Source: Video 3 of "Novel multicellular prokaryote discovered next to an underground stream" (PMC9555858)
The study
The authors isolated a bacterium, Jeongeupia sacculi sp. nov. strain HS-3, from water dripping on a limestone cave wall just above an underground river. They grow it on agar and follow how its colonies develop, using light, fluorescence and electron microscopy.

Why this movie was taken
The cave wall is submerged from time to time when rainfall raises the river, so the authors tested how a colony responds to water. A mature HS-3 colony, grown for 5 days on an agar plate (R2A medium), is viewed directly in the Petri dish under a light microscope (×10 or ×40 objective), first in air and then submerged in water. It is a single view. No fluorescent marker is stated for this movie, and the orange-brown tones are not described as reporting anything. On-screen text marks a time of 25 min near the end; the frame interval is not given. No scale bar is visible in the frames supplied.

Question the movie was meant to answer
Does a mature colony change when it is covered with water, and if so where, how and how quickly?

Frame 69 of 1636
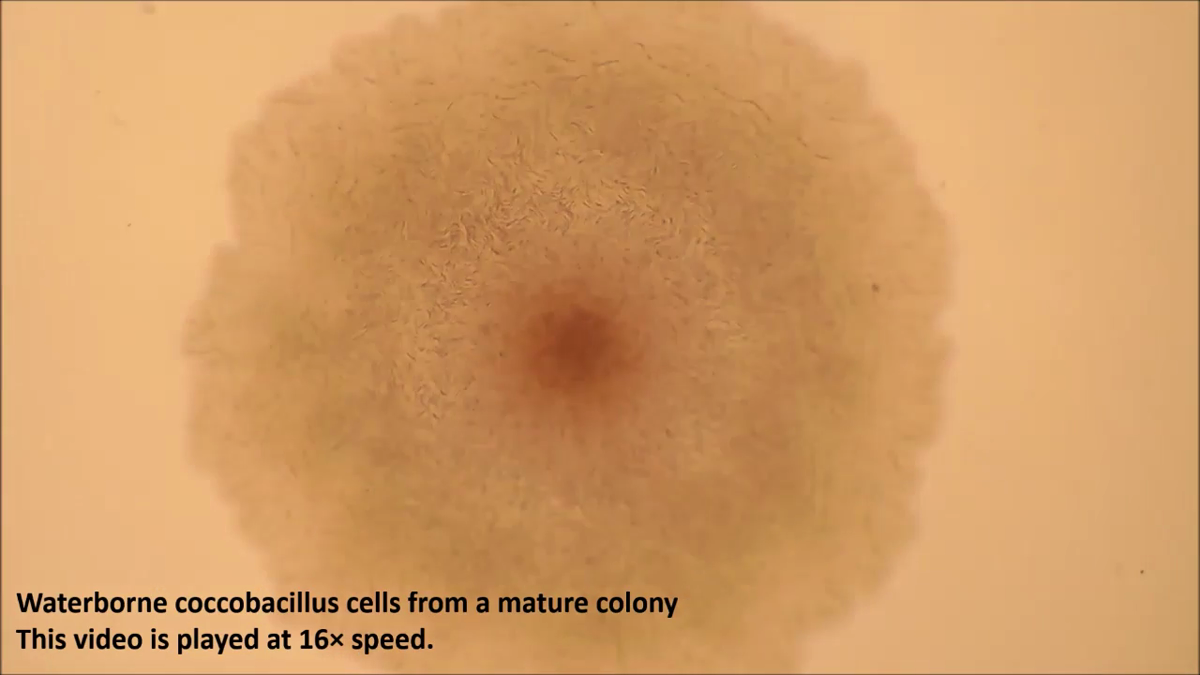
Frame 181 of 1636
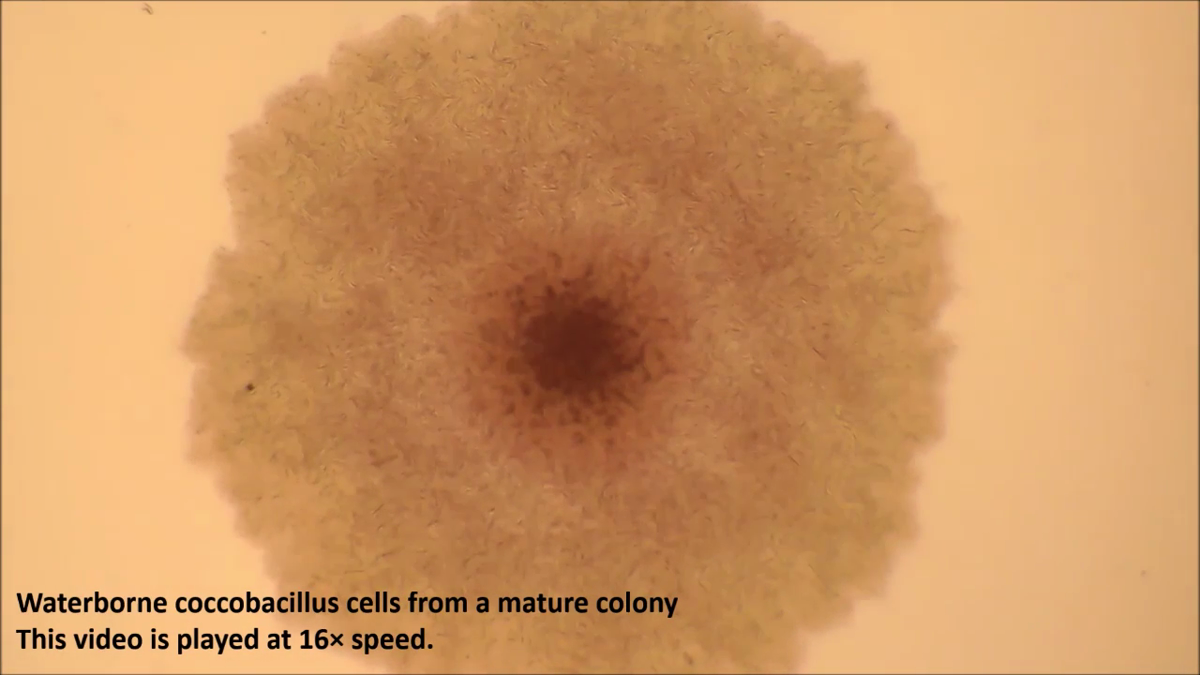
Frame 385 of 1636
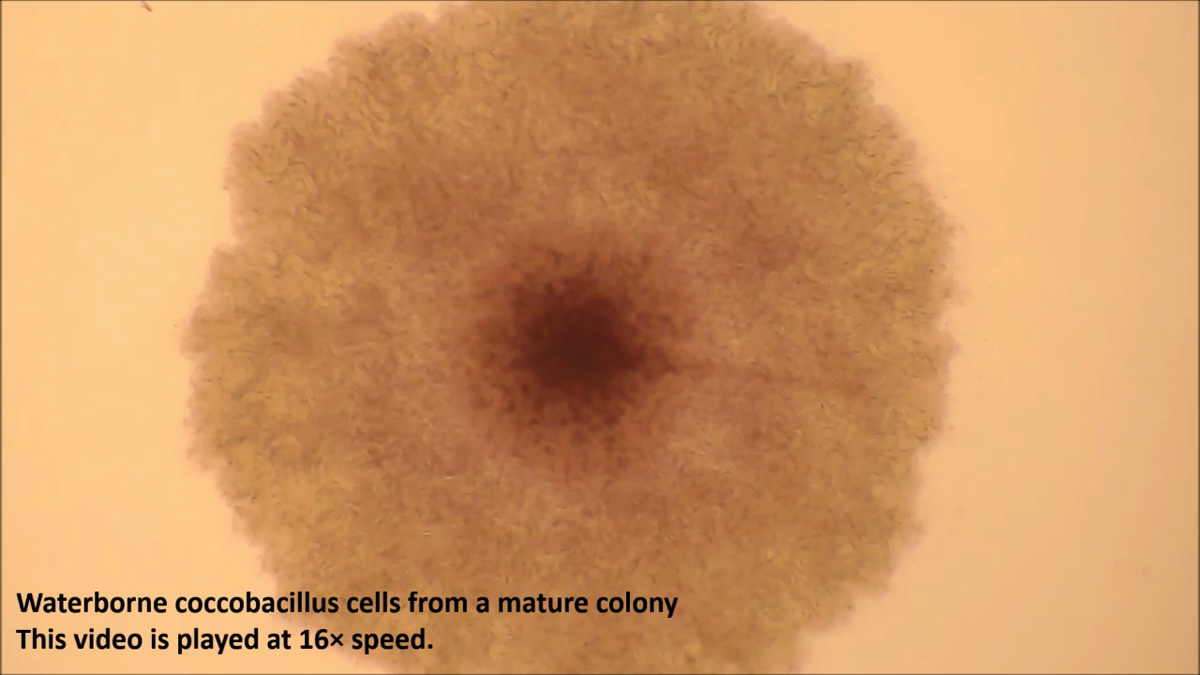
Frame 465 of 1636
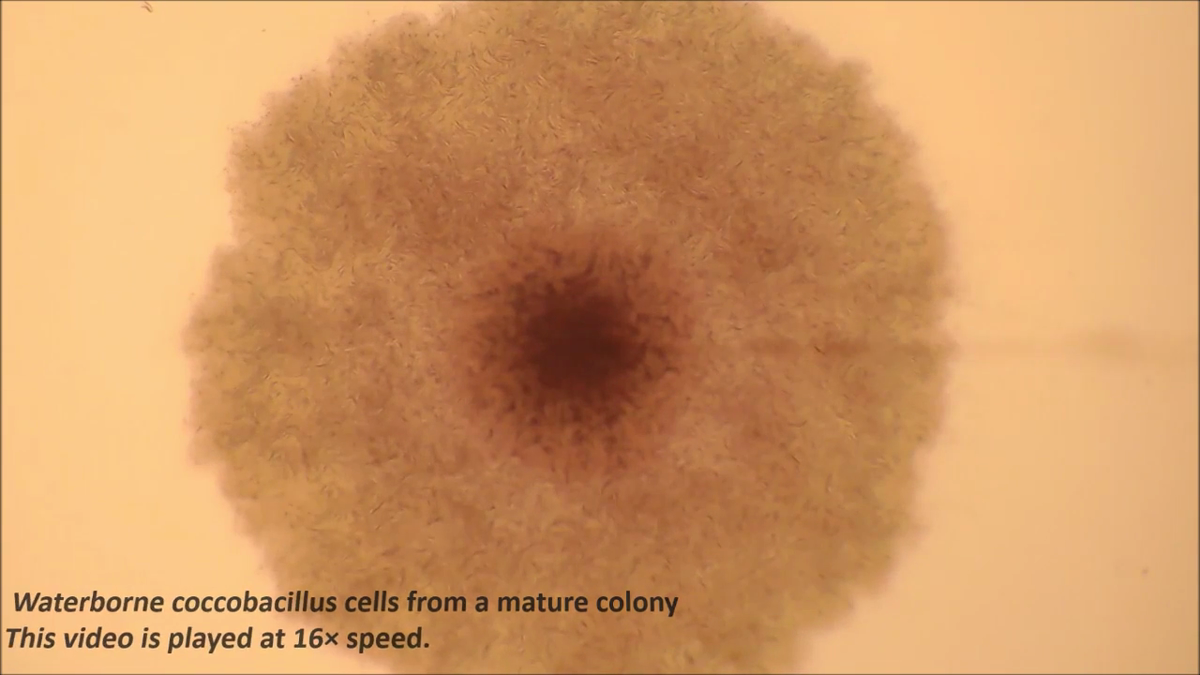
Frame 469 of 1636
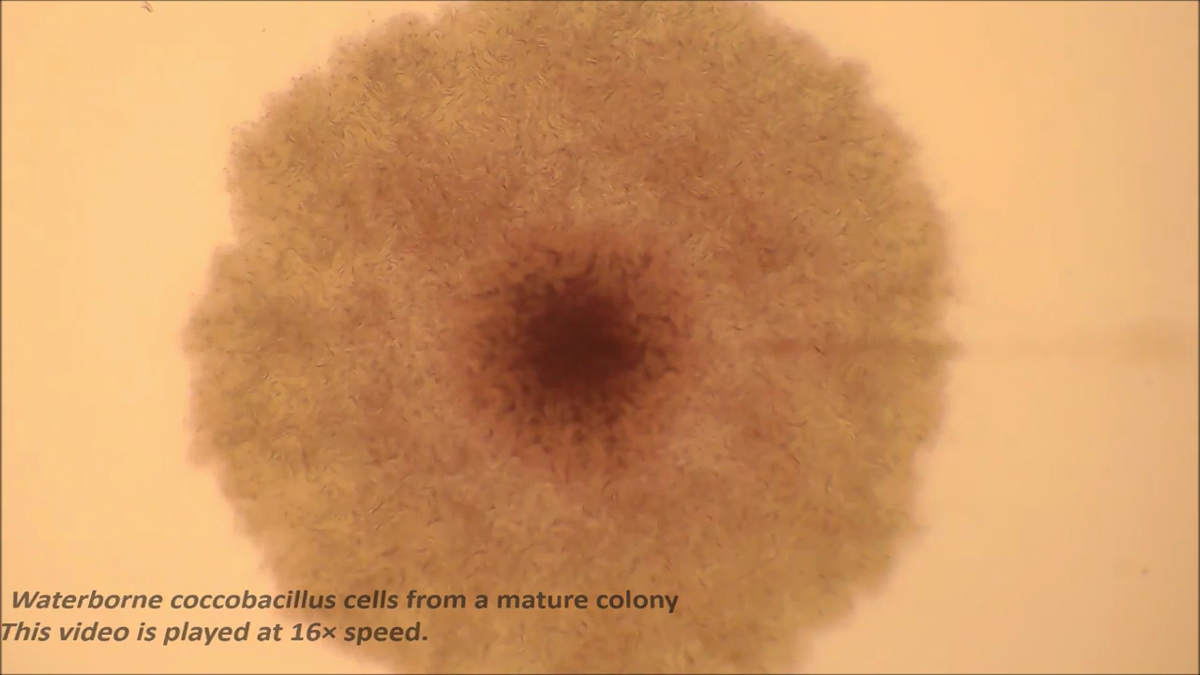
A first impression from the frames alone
Fringe of the core changes from separate dark spots to curled, roughly radial strands, then gives way to a labyrinth-like bed. Seen: soon after flooding (frames 94-234) the fringe holds small, separate, mostly rounded dark clumps. By about frames 933-1341 the same zone is full of short, curved, comma-like dark elements, many pointing roughly outward. After emptying, the floor is a maze of pale and dark curls of similar width. Known: HS-3 filaments form ordered, folding layers, and short cells proliferate inside the mature colony. Inference: the dark elements may be pockets or channels between folded filament layers that fill with loosened coccobacilli as water enters, and the labyrinth may be the drained channel system. That would make the filament layer a preformed container and drainage network rather than a passive ring. Focus drifts, and individual cells are not resolved.

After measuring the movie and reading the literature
Dark specks spread around a flooded colony's core
In the one flooded cave-bacterium colony filmed, fixed dark specks around the dark centre become more numerous outward over several minutes; they do not clearly turn from dots into curls, and many stay dark after the centre empties, which argues against simple drainage channels.

HS-3 colonies are sheets of ordered filaments that later enclose a central mass of short cells. This movie floods one such colony, and the short cells leave as jets. The first reader proposed that spots around the core become radial curls and then a labyrinth, and that these are channels that fill and drain.

Three tests decide that idea. Shape: at constant thresholded area, aspect ratio shows no trend, although the same measurement separates synthetic dots from commas; at fixed contrast there is a small, mostly early lengthening that rising contrast could produce. Radial orientation stays weak, and curves are already visible at frame 235. Draining: the emptying was not filmed, because frames about 1345-1435 are black. Structure: no fluorescence or sections of a flooded colony exist here. So the channel claim is unsupported.

What is seen, in one colony, is a ring of dark specks about 15 µm long that grows outward. At 100-125 px from the centre specks rise from 5 at frame 142 to 23 at frame 1330; nearest the core (50-75 px) they do not rise (16 to 12), and the distant bed goes 24, 33, 18. Background-corrected darkness spreads outward too, already before the exposure changes.

The specks are places, not travelling objects: 21 of the 25 strongest at frame 187 are still in the darkest quarter at frame 1330, and 17 of 25 in the emptied bed. Across the gap the darkness at 60-80 px halves, yet the pattern keeps its sign with about 0.6 of its contrast. Dark places lose a third of their contrast and pale places half, so dark places were not preferentially drained. Against a special role for the fringe, the far bed persists even better across the gap, and its texture drifts at least as much during filming, so slow focus change contributes.

The paper already states that release leaves the filament architecture and a tightly adhered bottom layer, displays specks and floor in Fig. 4D, and shows coarser filament seams between short-cell lobes in Fig. 4B. E. coli colonies do contain channels about 15 µm wide, dispersing biofilms leave central voids, and immersion dissolves or swells colonies depending on matrix. None shows drainage channels in HS-3.

Verdict: a fixed bed texture gaining visibility and extent as the core loosens, about 55% likely, cause untested. The container idea is the authors'. What remains new is a small measurement from a single colony. Confocal stacks before, during and after flooding would decide.

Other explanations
1. Preformed channels or pockets that fill with coccobacilli and then drain (first reader), about 10%. FOR: specks multiply outward in water; Fig. 4B shows coccobacillus lobes between filament seams; dark elements lose about a third of their contrast after emptying (mean log contrast -0.077 to -0.051 at 80-100 px), though selecting extremes predicts some shrinkage. AGAINST: pale elements lose more (0.064 to 0.031), so there is no preferential draining of dark places; drained channels should turn pale; Fig. 4B lobes are many tens of µm; jets leave from the core and no flow along a speck was seen; emptying was not filmed. Pockets that fill and stay filled are not excluded.
2. Small clumps of coccobacilli in the bed, left behind, about 20%. FOR: dark like the core, denser near it, remain after release. AGAINST: the far bed has similar, fainter texture. Cells are not resolved, so not testable here.
3. Focus, exposure or compression as the whole cause, about 15%. FOR: blur or refocus near frames 421 and 532, exposure changes at 574-600 and 793-865; compression smears fine texture; the outer texture decorrelates at least as much (142 vs 1330: 0.26 outer, 0.39 fringe). AGAINST: a focus excursion at 409-433 fades specks without making curls (correlation 0.80, then 0.91), added blur does not raise aspect ratio, and outward OD rise predates the exposure changes.

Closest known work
NEAREST: PMC9555858 (source, opened in part): same colony, release, filament floor left behind, lobes and seams. Left as new: only the measured outward increase and fixed positions of fringe specks, in one colony and without a tested cause.
PMC7490401 (passages opened): E. coli macro-colonies contain channels about 15 µm wide, lined by cells pole to pole, linking centre to edge; similar size scale to the specks, but those are shown by fluorescence as non-fluorescing gaps, without a release event in the passages read.
PMC10746223 (passages opened): P. aeruginosa native dispersion leaves central voids visible in bright field; same idea of an emptied centre with a wall left, but in flow-cell microcolonies.
PMC12934947 (preprint, passages opened): B. subtilis colonies put in water dissolve, stay intact or swell depending on matrix polymers; no core fringe described in the passages read.
PMC9568850 (search abstract only): E. coli channel shape depends on nutrients and substrate.

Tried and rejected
Constant-area speck shape: no dot-to-curl trend, although the code separates synthetic dots and commas. Radial alignment: rises but stays weak and partly reflects a jet; blob axes show none. Pattern matching inside the core (radius under 55 px): uninformative, because the core is opaque before the gap. Early fringe to bed: weak match (r 0.30 at frame 187, null max 0.21). Step-wise correlation to find a sudden rearrangement: dips (e.g. frames 502, 550) occur in the outer colony too, so focus/blur. Raw sharpness over the early outer colony was partly contaminated by the caption and not used. Searches for colony rewetting and interior release found no report of this texture.

